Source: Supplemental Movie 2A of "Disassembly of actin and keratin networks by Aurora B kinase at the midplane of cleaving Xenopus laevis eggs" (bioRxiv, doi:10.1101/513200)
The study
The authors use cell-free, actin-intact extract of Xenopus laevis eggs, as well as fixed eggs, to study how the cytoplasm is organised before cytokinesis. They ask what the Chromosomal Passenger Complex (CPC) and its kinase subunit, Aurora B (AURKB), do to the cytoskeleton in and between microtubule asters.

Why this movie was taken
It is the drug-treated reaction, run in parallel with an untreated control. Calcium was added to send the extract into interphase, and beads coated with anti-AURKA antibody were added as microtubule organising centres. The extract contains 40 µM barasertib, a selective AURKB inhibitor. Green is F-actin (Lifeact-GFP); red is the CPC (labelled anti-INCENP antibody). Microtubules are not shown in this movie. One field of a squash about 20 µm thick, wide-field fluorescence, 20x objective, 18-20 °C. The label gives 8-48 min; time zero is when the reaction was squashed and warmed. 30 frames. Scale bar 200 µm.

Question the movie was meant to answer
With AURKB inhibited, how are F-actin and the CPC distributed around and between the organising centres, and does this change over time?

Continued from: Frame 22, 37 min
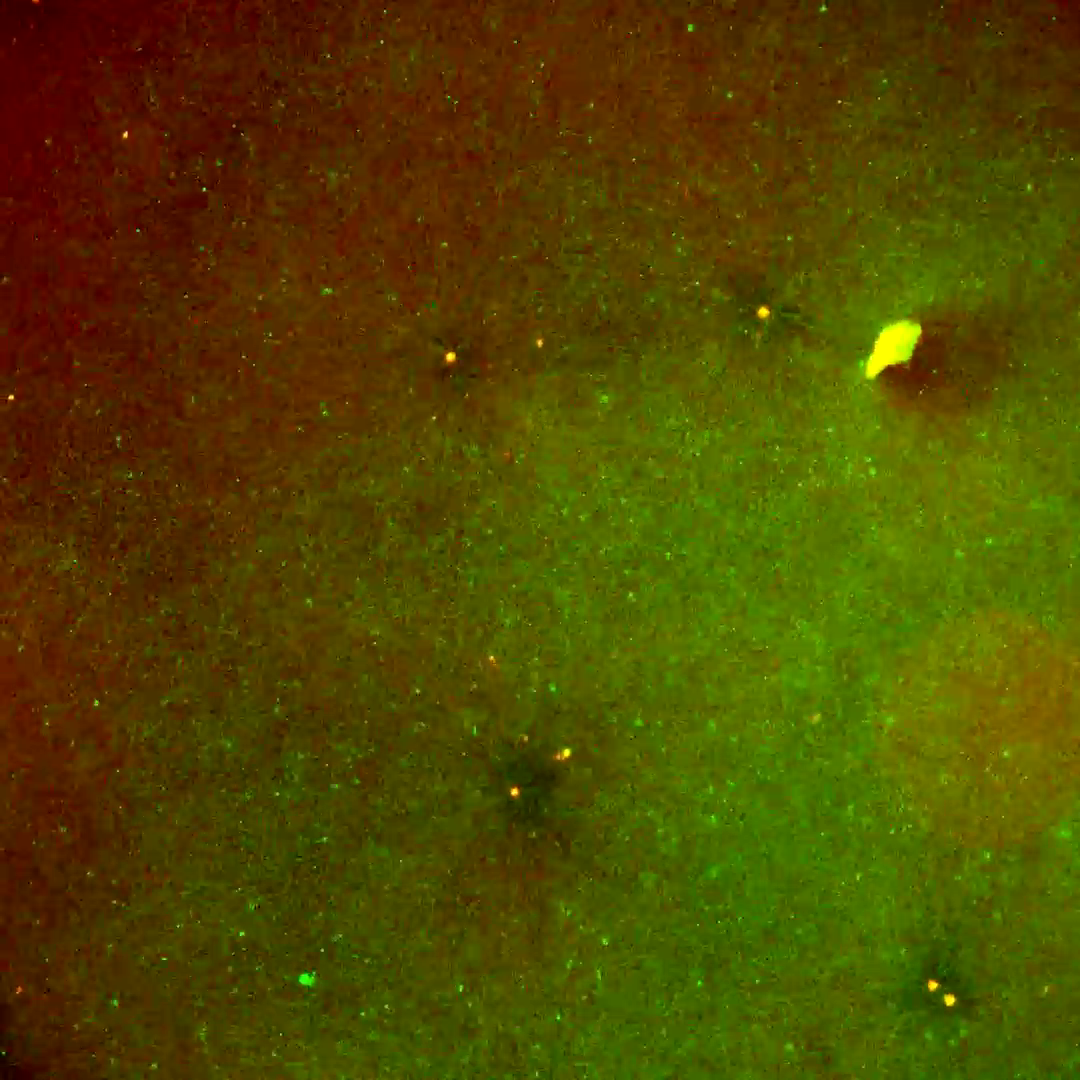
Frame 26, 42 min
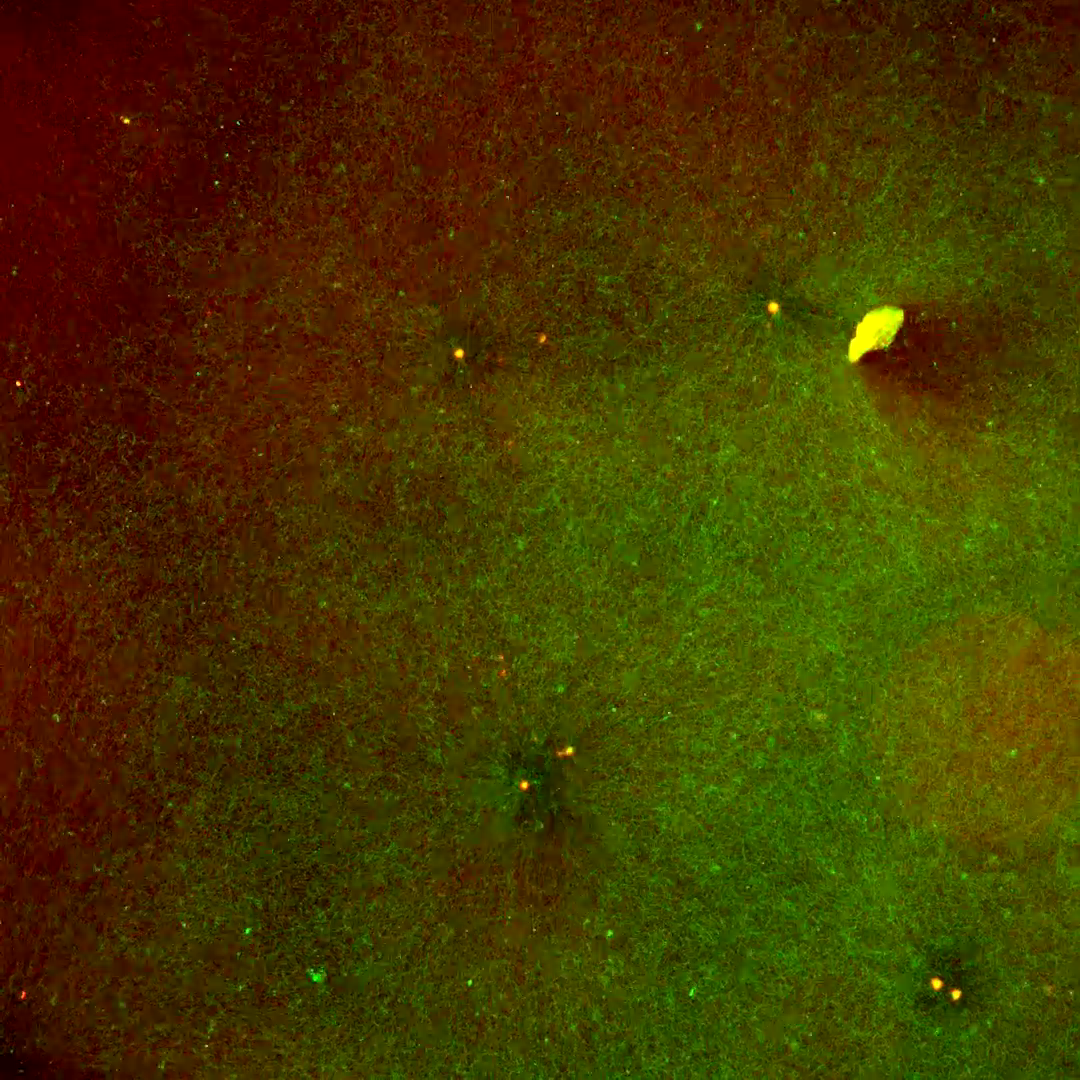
The asters still sit in a continuous F-actin network. Fine filaments appear across the whole field at 41 min, too abruptly and uniformly for new assembly, so image detail has returned. The meshwork suspected lost at 20 min has therefore largely survived, and clearing is concentrated at aster centres and behind the clump. Radial filaments cross the lower-left halo and fan out from the upper right bead, probably along microtubules.

This clearer view strengthens the main negative result: the meshwork continues between asters with no distinct F-actin-poor band, and INCENP forms no line. In the parallel untreated reaction at this time, bright INCENP lines outline every aster inside wide actin-free bands. INCENP here is instead about 10-15% dimmer between asters than within them, closely following microtubule density in the companion tubulin recording. Weak microtubule-bound CPC could produce this, but so could spill-over from the tubulin label.

The bright clump closes another 25 µm or so on the upper right bead, slower than before, while both bead pairs hold their spacing. Its wake stays F-actin-poor but INCENP-positive, with a sharply defined meshwork edge. INCENP is strongest along the dense microtubules beside the wake, so this signal need not be soluble protein left behind. Dynein could be pulling the clump, but contraction alone remains possible.

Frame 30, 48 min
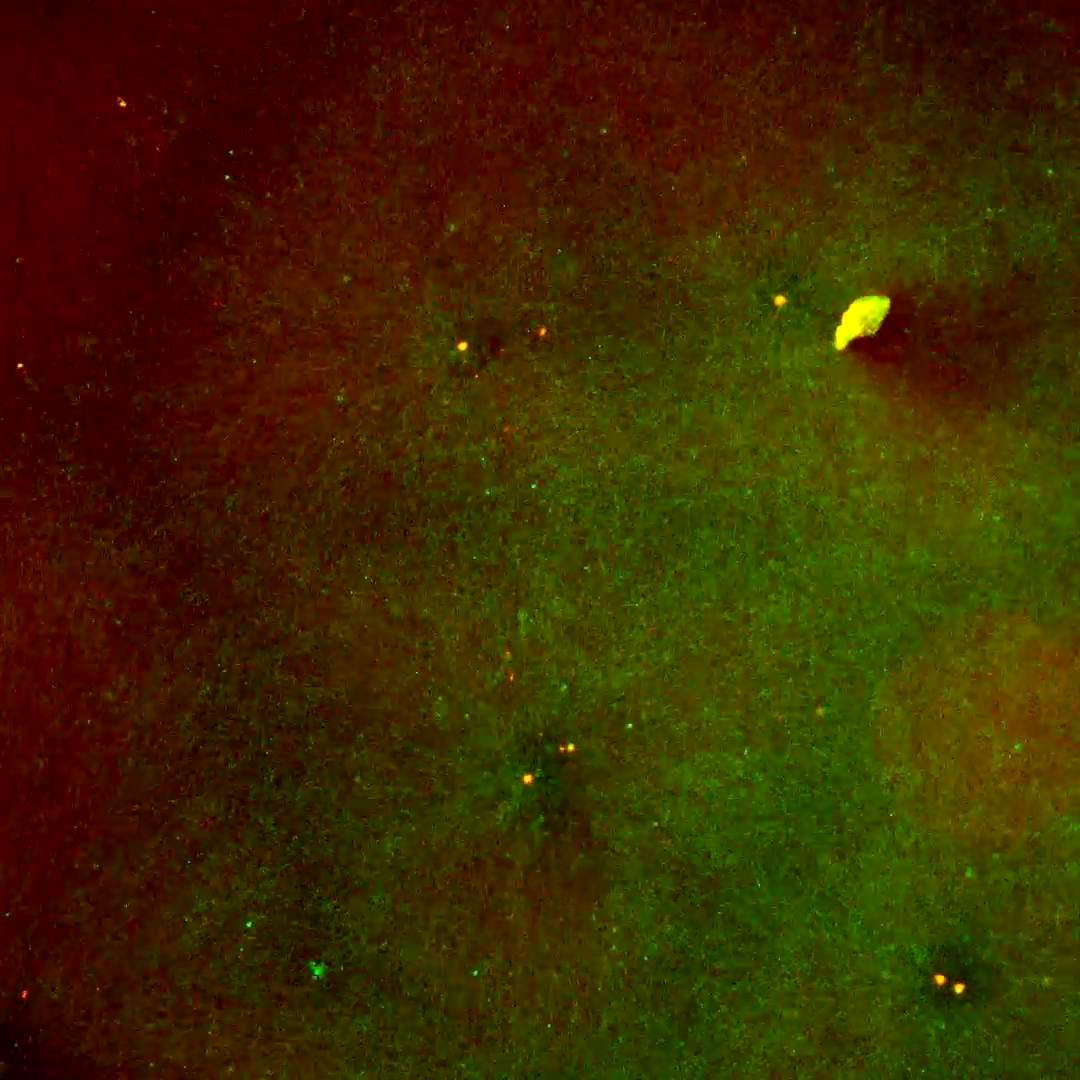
The asters have settled into a near-steady arrangement within one continuous F-actin network. Both bead pairs hold their spacing to about 1%, and nearby small particles barely approach. F-actin contrast recovers next to the two left-hand beads, although the lower-left clearing persists as a plume to one side, while the lower right centre stays cleared. INCENP and, in the companion recording, microtubules remain low at all four centres. The fine meshwork blurs again after 42 min and Lifeact dims across the field, but the other channels dim as well, so this is more likely bleaching or display scaling than disassembly.

Only the bright clump still moves appreciably, closing another 15-20 µm on the upper right bead and leaving an actin-poor, INCENP-positive wake. Its approach has slowed from roughly 40 µm in a similar earlier interval. Shorter pulling microtubules, compressed network ahead or waning contraction could each explain this.

INCENP still forms no line between asters. The signal there has instead fallen to about 12-19% below the flanking asters, matching microtubule-poor gaps in the tubulin recording. F-actin shows at most a shallow dip of about 10% between asters, including the upper pair that met more than 30 min ago, whereas untreated boundaries are now virtually empty of F-actin. A merely delayed CPC zone is therefore unlikely. The parallel comparison supports a requirement for AURKB activity in both CPC recruitment and local actin clearing.

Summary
Interphase egg cytoplasm organises its F-actin around bead-nucleated asters, whose microtubules are seen only in the companion tubulin recording. At 8 min, a disordered meshwork fills the extract, and F-actin radiates from dense tufts at the beads. By 15 min radial alignment reaches very roughly 200 µm, guided by growing microtubules, and the upper asters have met. The tufts peak near 12 min and then shrink. F-actin-poor halos appear around the beads by 20 min and are deepest at about 31-34 min. By 48 min F-actin contrast has recovered beside the two left-hand beads, leaving a plume to one side of the lower-left one, while the lower right centre stays cleared. Meshwork survives elsewhere, as the sharper frames at 41-42 min show.

INCENP signal is diffuse at first, apart from beads, particles and a large bright clump that is probably an aggregate. Later it becomes dimmer at aster centres and in broad bands between asters. The upper beads separate from about 207 to 273 µm, mostly before 26 min, whereas the lower pair barely changes after 15 min. The clump moves from roughly 310 to 65 µm from the upper right bead, leaving an F-actin-poor wake. By 48 min its approach has slowed and the asters are nearly stationary.

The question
With AURKB inhibited, the asters align F-actin radially, but it remains continuous where they meet. No INCENP line appears between neighbours by 48 min, and any F-actin dip there is shallow, about 10%. In the parallel untreated reaction, INCENP lines are clear by 15 min with F-actin already reduced along them, and by 48 min those boundaries are virtually actin-free. INCENP does change with time here, but inversely: from about 31-37 min it falls between asters, to 12-19% below the flanking asters at 48 min. The streak joining the upper beads at 20-26 min runs along their axis, so it is not a boundary.

The movie and its control answer clearly for sharp boundaries, and 48 min argues against mere delay. They answer only partly for weak microtubule-bound CPC, because tubulin spill-over could mimic it. Poor detail from 19 to 40 min limits what can be said of fine filaments.

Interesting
1. Aster centres clear F-actin although no CPC boundary forms (20-34 min). INCENP is low there too, and microtubules follow at the lower beads by 31 min, so organelle crowding may displace cytoplasm; ER concentrates around such beads in other extract work (PMC7759381). The halos are clear, the mechanism is not. Image membranes and an inert soluble dye, with and without dynein inhibition.

2. The clump and upper right bead approach each other from about 13 min, as the growing aster nears the clump. The bead moves some 50 µm relative to the other beads, which explains most of the upper pair's separation; AURKB inhibition has been reported to block aster movement (PMC7759381), so this movement may be a special case. A microtubule bundle reaches toward the clump at 26 min, favouring dynein pulling, but contraction could contribute. The wake loses F-actin and does not refill, while a dense fan of microtubules remains beside it. I am confident of the motion, less of the cause. Track added particles while inhibiting dynein or myosin II, and cut the network with a laser to measure actin recovery.

3. INCENP comes to follow microtubule density instead of collecting between asters (37-48 min). The CPC may keep weak microtubule binding without AURKB activity, unable to concentrate at overlaps. I am confident of the pattern; tubulin spill-over is the main alternative. Repeat without labelled tubulin.

